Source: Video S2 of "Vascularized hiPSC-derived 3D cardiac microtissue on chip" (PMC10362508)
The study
The authors put small 3D cardiac microtissues, made from human iPSC-derived cardiomyocytes, endothelial cells and cardiac fibroblasts, into a microfluidic chip. They are embedded in fibrin hydrogel together with further iPSC-derived endothelial cells and human brain vascular pericytes. The authors study the endothelial network and how endothelial cells and cardiomyocytes influence each other.

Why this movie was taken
It is part of the basic description of the chip with added vascular cells. Fluorescent 2 µm beads were put into the medium at one media inlet. The same field is shown twice, recorded simultaneously: left, "Contraction video", with cardiomyocytes (green, ACTN2, a sarcomere protein) and endothelial cells (orange, mCherry); right, "Perfusion video", with endothelial cells (orange) and beads (white). Labels say spinning disk, 20×. Fibroblasts and pericytes have no stated colour here. No clock or scale bar is visible in the frames supplied; the frame interval, playback speed and exact culture day are not stated (chips were generally characterised on days 5–7).

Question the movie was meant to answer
How does the tissue behave over time, and where, if anywhere, do the beads go relative to the endothelial structures?

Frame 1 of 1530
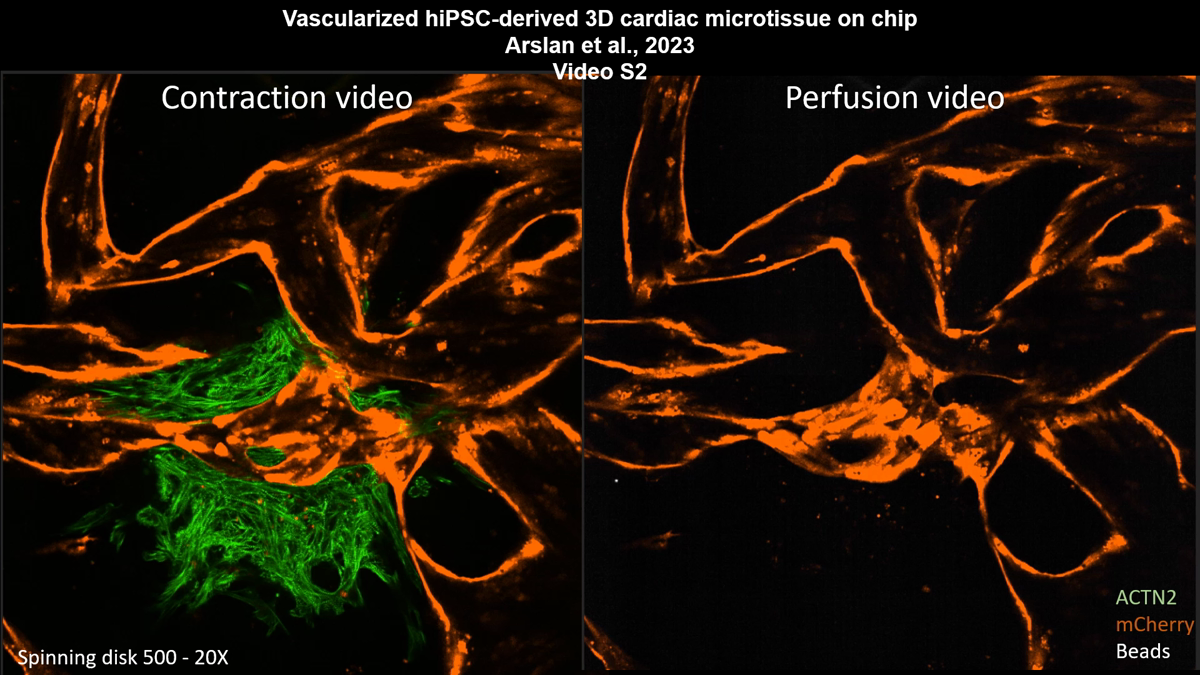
This chip joins a contractile tissue to a self-assembled vascular bed, and the two are physically intertwined here. ACTN2 marks the Z-discs of cardiomyocyte myofibrils. These fibrils run roughly parallel in the cardiomyocytes above the central endothelial mass and in more varied directions in the larger group below it, so the sarcomeric machinery is assembled. In cardiomyocytes generally, each action potential raises cytosolic calcium and the myofibrils shorten; a single frame cannot show whether these cells are beating.

The mCherry-positive endothelial cells form a dense sheet-like mass between the cardiomyocyte groups, continuous with branches reaching into the surrounding fibrin. Several branches appear in optical section as paired thin walls around a dark interior, as expected of hollow tubes. Other dark areas, such as the loop beside the microtissue, could be gel enclosed by vessels rather than lumen. Fibroblasts and pericytes, the likely supporting cells, are unlabelled.

The 2 µm beads test which spaces are open and connected to the inlet: beads carried along between the walls would indicate a perfusable lumen, whereas the fibrin should largely hold them back. No stream of beads is evident inside the endothelial structures yet, so the network looks tubular, but its perfusion is unproven.

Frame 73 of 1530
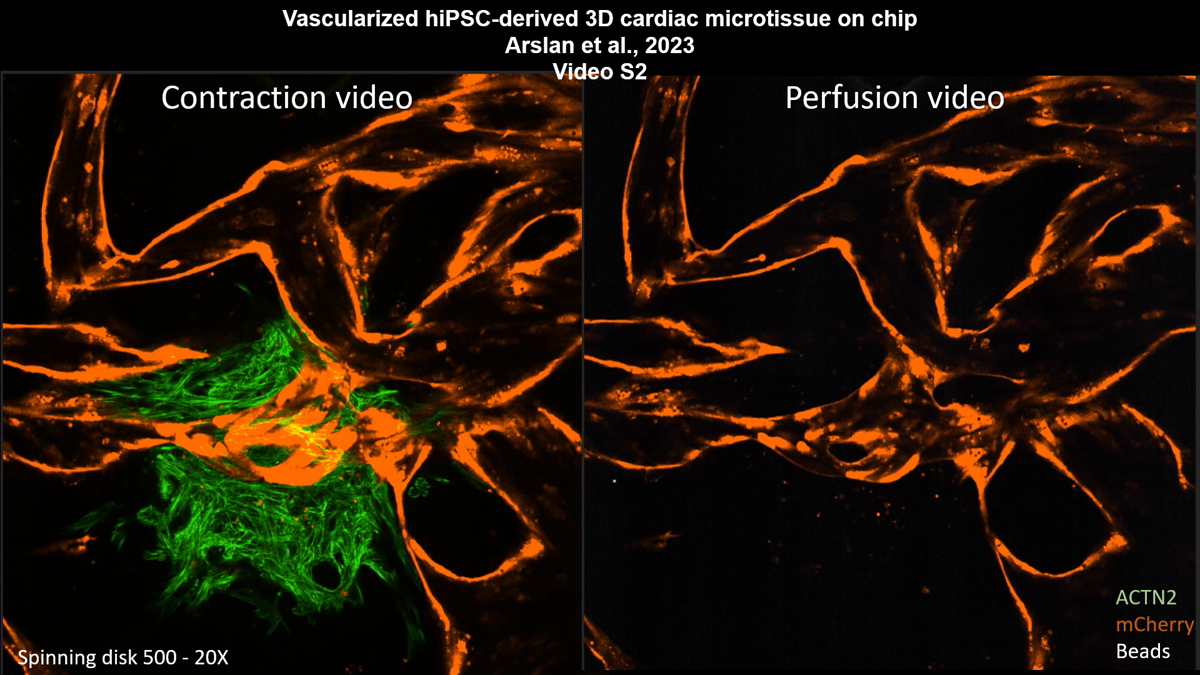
The cardiomyocytes are beating, and their contractions deform the endothelial cells attached to or packed among them. In the contraction panel the core holds steady, then changes abruptly: the endothelial mass shifts and fills the optical section, and ACTN2-positive fibrils appear over it, probably because shortening myofibrils pull tissue from other depths into focus. The mCherry change is therefore displacement, not new expression. Distant vessels barely move, so the strain is largely absorbed near the microtissue.

The perfusion panel shows a compact core relaxing quickly into thin, gapped endothelium, then staying quiet. The core's density in my first note was thus partly a contracted state. Because the panels show different phases at the same frame, they should not be aligned beat for beat.

A faint streak in the dim, wide space right of the core lies closer to the microtissue one exposure later, as a dim, out-of-focus bead carried inward would. Other faint streaks lie below the large loop. The wide space is therefore probably an open vessel interior, though these traces are weak. A bead-like spot outside the endothelium stays put.

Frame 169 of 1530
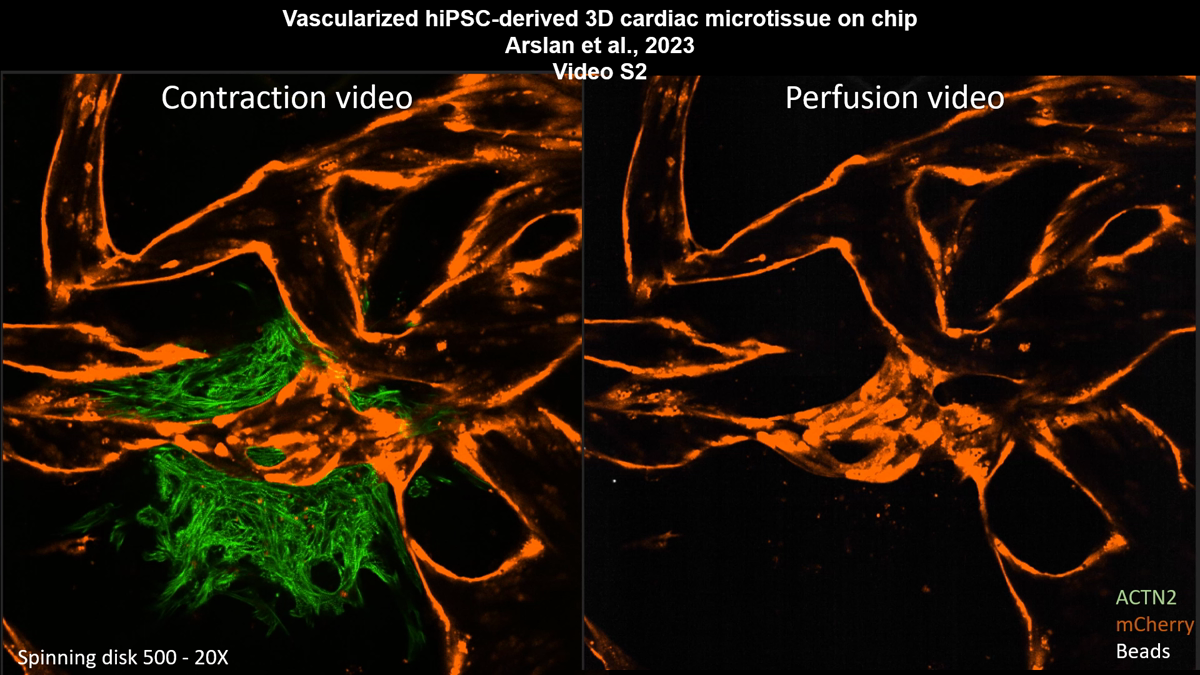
The cardiomyocytes contract and relax a second time, and the tissue recoils almost to its starting shape, so the deformation is largely elastic. After the earlier beat the endothelium snaps back quickly, then keeps settling slightly through the quiet phase. It then fills the core abruptly while ACTN2 still shows its resting pattern, ACTN2 fibrils cross the core next, and both return. A small ACTN2-positive patch inside an endothelial opening persists, supporting close intermixing of the two cell types. In the perfusion panel, the long-quiet core has just filled again, its next beat. Distant vessels stay nearly still.

Beads now move on two sides of the microtissue. A streak beside the large loop, between two walls, lies farther down the channel in the next exposure, most simply one bead carried downstream. On the opposite side, a bead creeps toward the microtissue just inside the wall of a vessel leading to the core. Both move while the core rests, so a pressure difference from the inlet probably drives them. No bead is resolved inside the core, and the bead-like spot outside a wall stays put, as expected if lodged in fibrin.

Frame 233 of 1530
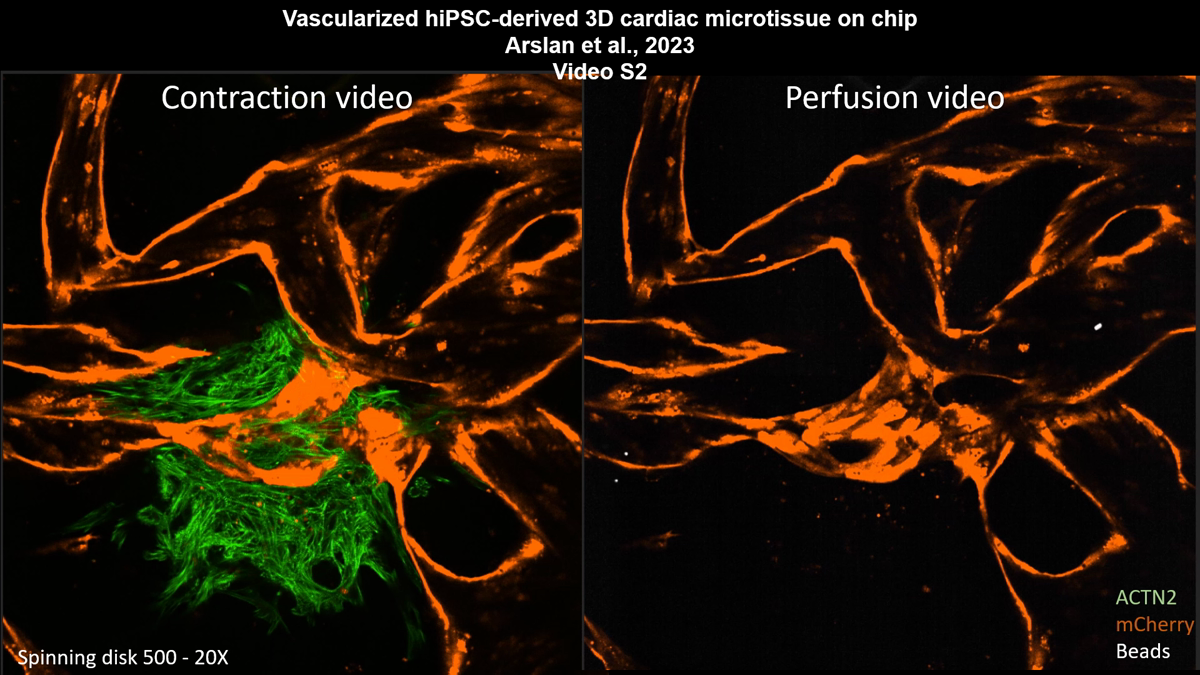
A bead is now carried through the dim, walled space beside the core, the clearest sign yet that this vessel interior is open. It advances toward the microtissue by a similar distance in each new exposure; it seems to halt only because each exposure is held for many frames. It enters while the core is contracted and keeps coming as the core changes shape, so flow in this vessel does not stop during a beat. Streaks also pass beside the large loop, and on the opposite side two beads creep along the vessel leading to the core. No bead is resolved within the core.

In the perfusion panel the striped, filled core gives way to a dense upper patch over a dim centre, holds there, then fills again. The contraction panel has jumped back to its opening images, so its present beat is a replay of the first one, not a third contraction. It shows the same dense patch, with ACTN2 fibrils crossing the dim centre. Myofibrils therefore probably occupy this plane when endothelium leaves it. The filled core appears before and after the dense patch, so it is probably a transitional stage and the dense patch the contracted one.

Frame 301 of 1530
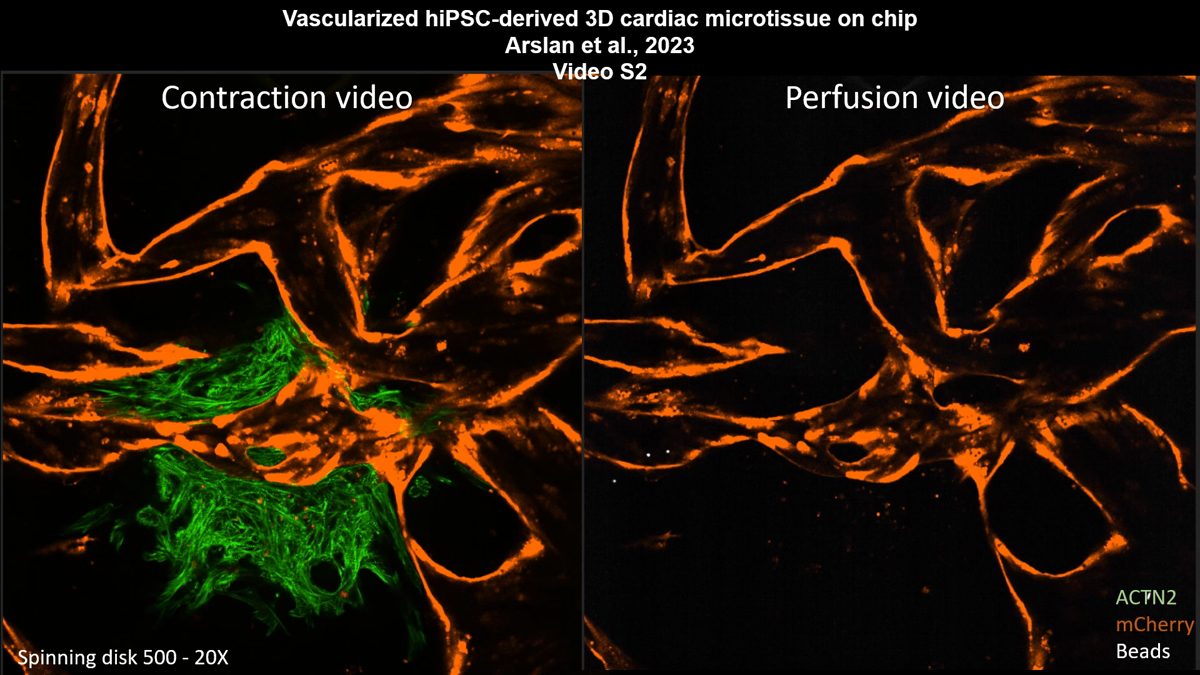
Beads now reach endothelial channels on both sides of the microtissue, so at least part of this network is open and carries flow. The bead in the wide vessel moves closer to the core and then leaves view. Streaks next appear in the channel between the large loop and the outer wall, then farther down. They trace a plausible route around the microtissue, though they need not be the same bead. On the opposite side, two beads creep toward the core just inside a vessel wall, while a spot outside that wall stays fixed. This slower movement probably reflects higher resistance or drag near the wall.

The perfusion-panel core relaxes to gapped endothelium and stays quiet, suggesting this is the resting state; the replayed beat in the contraction panel ends the same way. Beads keep advancing during the quiet phase, so flow does not need contraction and is probably driven by inlet pressure. The bead pair nevertheless moves almost twice as far per exposure just after the core relaxes as it does later in the rest. Relaxation may thus briefly speed inflow by letting squeezed channels refill. No bead is resolved inside the core.

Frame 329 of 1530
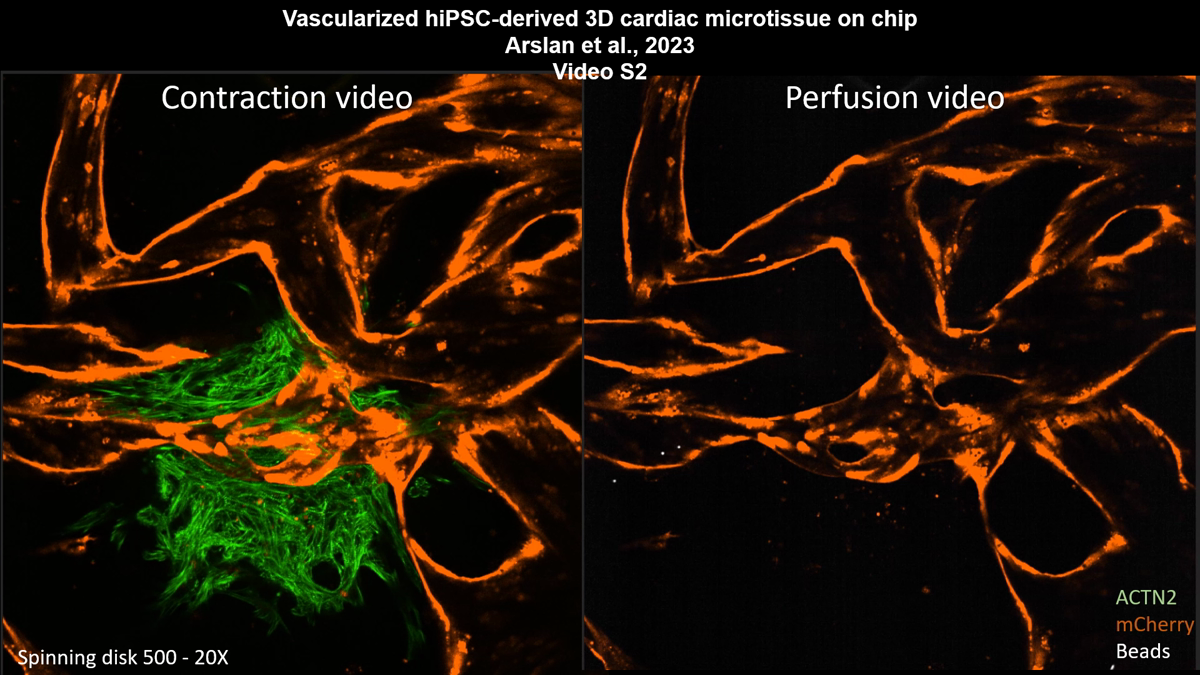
The endothelium and myofibrils move as one composite, as the contraction panel's replay of its second beat shows. From rest, the endothelium shifts first into a filled core and then a dense upper patch over a dim centre, while ACTN2 initially keeps its resting pattern. Fibrils then cross the centre, and finally the mCherry pattern reopens while the fibrils remain displaced. The lag at onset and recovery probably comes from the markers being recorded alternately. At the height of the beat both markers are displaced together, with fibrils lying where the endothelium has left the plane. The dense-patch state is probably contraction, since it briefly interrupts a longer, stable resting form.

In the perfusion panel the core stays at rest, yet the bead pair creeps farther toward it, supporting flow driven by pressure at this stage. The spot outside the wall stays fixed. Beyond the large loop, streaks appear progressively farther down the channel to the field edge, consistent with one bead travelling faster there. Beads have still not been resolved inside the core.

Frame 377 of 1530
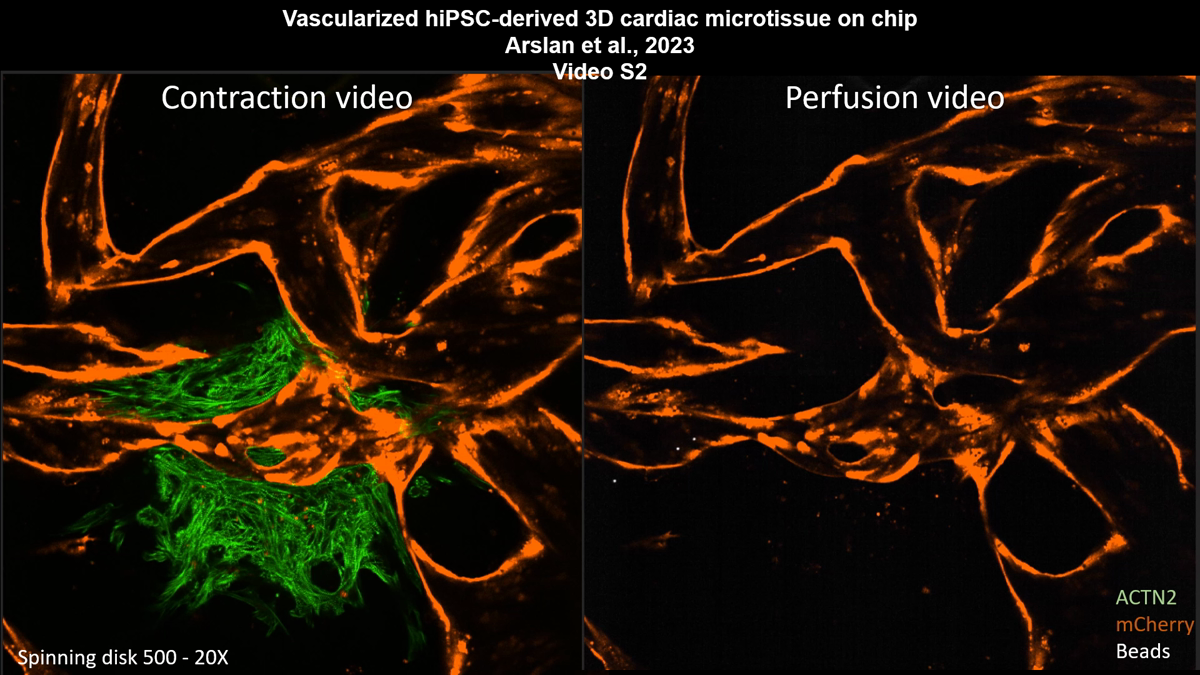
The microtissue is at rest in the perfusion panel, and beads keep moving toward it. The bead pair creeps along the vessel leading to the core by nearly equal small steps. The trailing bead reaches about where the leader was and their spacing barely changes, so both probably ride the same slow stream, although loose attachment to each other is possible. Steady advance with no beat under way again favours flow driven by inlet pressure. They are nearing the point where the vessel walls converge at the core, but have not entered it. The spot outside the wall stays fixed, and no new streak is resolved around the large loop.

In the contraction panel, the replayed second beat ends: the ACTN2 fibrils that still crossed the core return almost at once to their resting arrangement, leaving only the small patch framed by an endothelial opening. ACTN2 thus joins the already reopened mCherry pattern, as expected of a recording lag. Passive recoil of stretched cells and fibrin probably restores this shape. The clip then starts over, so the repeats are not independent evidence of steady beating.

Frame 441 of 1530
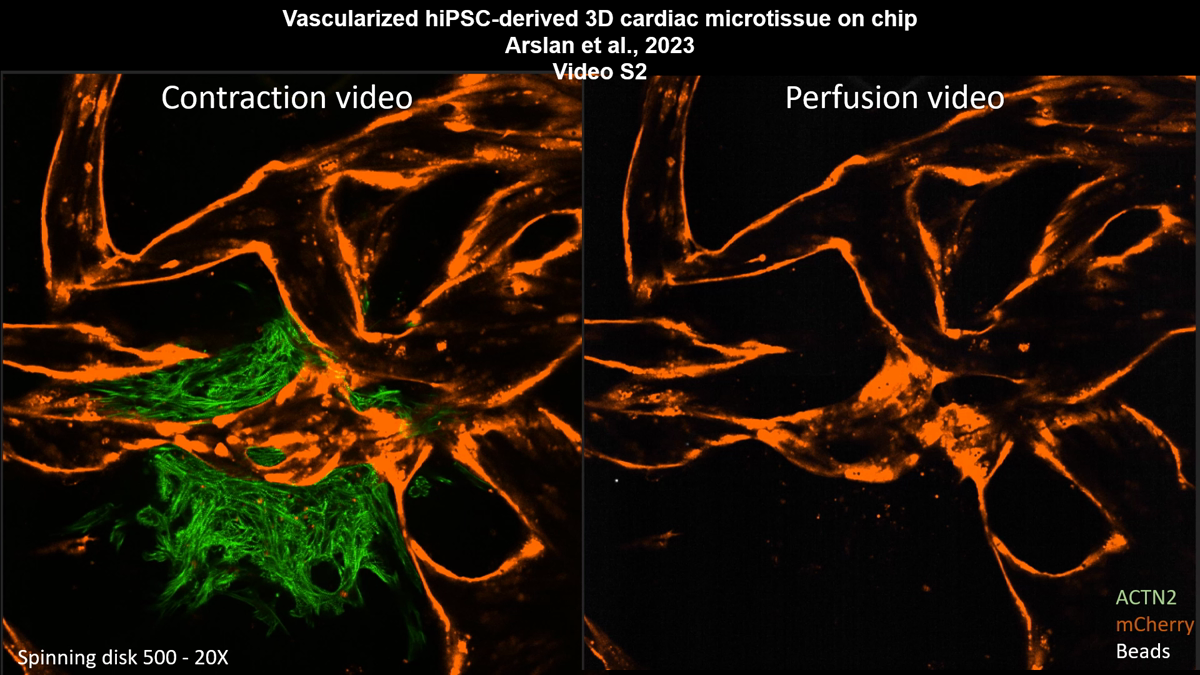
The cardiomyocytes contract again in the perfusion panel, and the bead pair almost stops at the same time. The core enters the dense-patch state and stays close to it. The leading bead is lost from view, and the trailing bead dims and barely advances in the vessel leading to the core, although it crept on steadily during the preceding rest. Contraction therefore probably raises pressure or narrows channels in the core and opposes inflow. A shift in depth may explain the dimming, and neither bead is seen entering the core. The spot outside the wall is nudged slightly toward the microtissue, by less than its own width, so the beat also pulls weakly on the nearby fibrin.

The contraction panel replays its first beat: the core fills with striped endothelium, passes into the dense upper patch with ACTN2 fibrils across the centre, then returns through a filled stage to its gapped form. The filled core is thus transitional on both strokes, with the dense patch near peak contraction. The panel is played faster than the perfusion view, so beat durations should not be compared between them.

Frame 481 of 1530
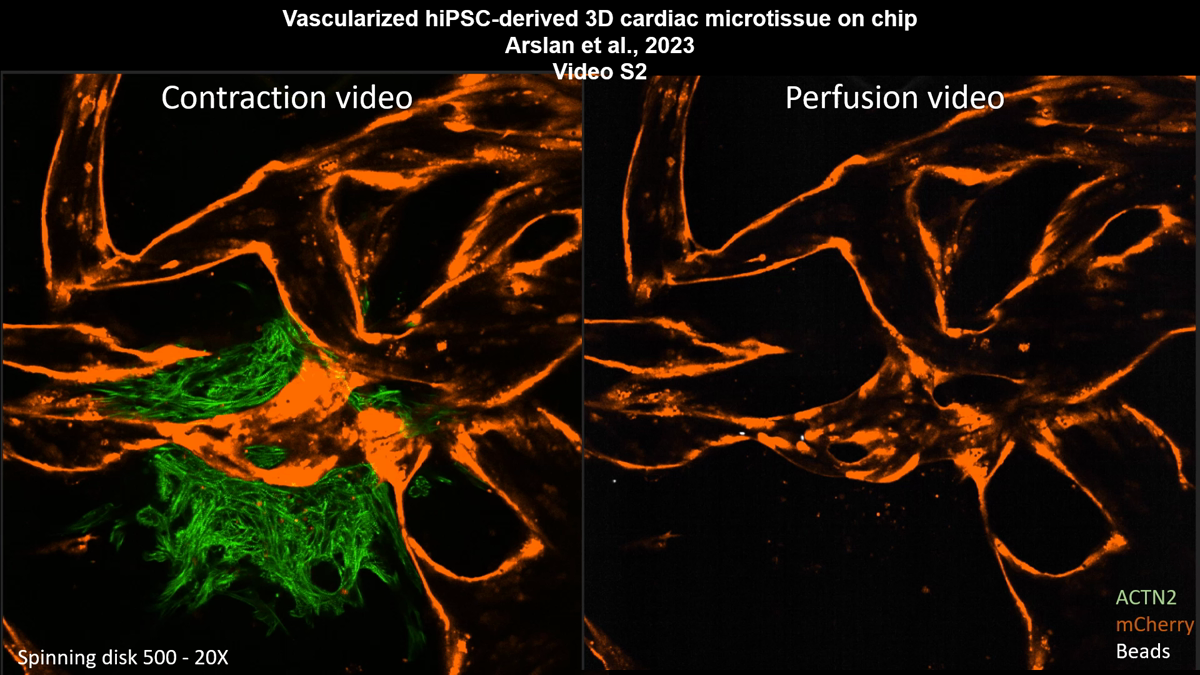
Relaxation appears to draw beads into the microtissue's edge. As the perfusion-panel core returns to its gapped resting form, a faint bead is still in the vessel leading to it. In the next exposure one bead lies past the point where the walls converge, among endothelial cells at the core margin, and another has moved well along the vessel behind it. They are probably the earlier pair, now moving several times farther per exposure than before the contraction. Refilling of channels squeezed during the beat would do this, although the narrowing entrance alone would also speed the stream. Inlet pressure probably supplies the background flow, and this is the best evidence so far that a channel continues into the endothelial core.

The leader then barely moves, probably slowed by a narrow or tortuous passage or by contact with the wall, and the trailing bead gains on it. The spot outside the wall has returned to its resting place.

In the contraction panel, another replay begins: the endothelial core fills while ACTN2 still shows its resting pattern, the familiar onset lag between markers.

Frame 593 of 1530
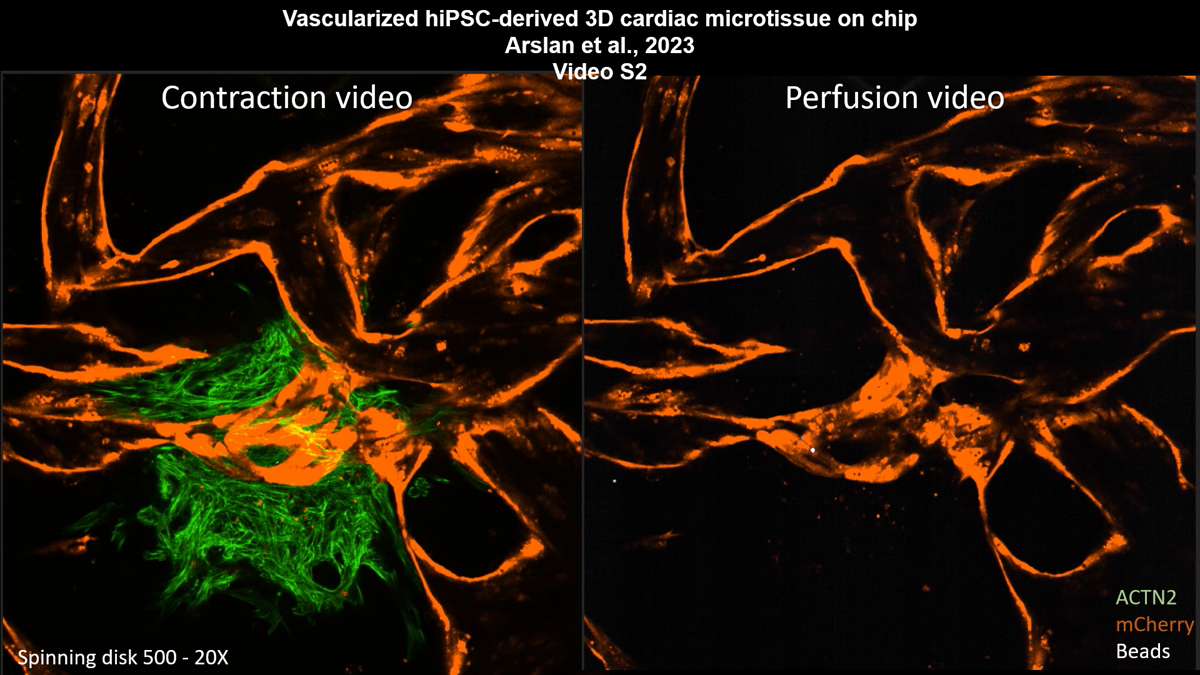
A bead is now carried past the convergence of the vessel walls and into the microtissue's endothelial core, so the feeding channel probably continues as open lumen inside it. The trailing bead advances in shrinking steps, catches up with the leader and passes beneath it, now lying slightly deeper among the core endothelial cells. The leader stays at one spot throughout, dimmer but still visible, so it is probably held in a narrow passage or against the wall while the channel beside it remains open. Most of the advance happens while the perfusion-panel core is at rest, favouring inlet pressure. The last step coincides with the start of a contraction, which may also have displaced the bead with its surrounding tissue. Exit from the core, and so through-flow, is still unshown. The spot outside the wall stays fixed.

The contraction panel finishes replaying one beat, then the other: the dense upper endothelial patch returns with ACTN2 fibrils across the centre, then the core refills with striped endothelium while fibrils still cross it, the filled stage of relaxation.

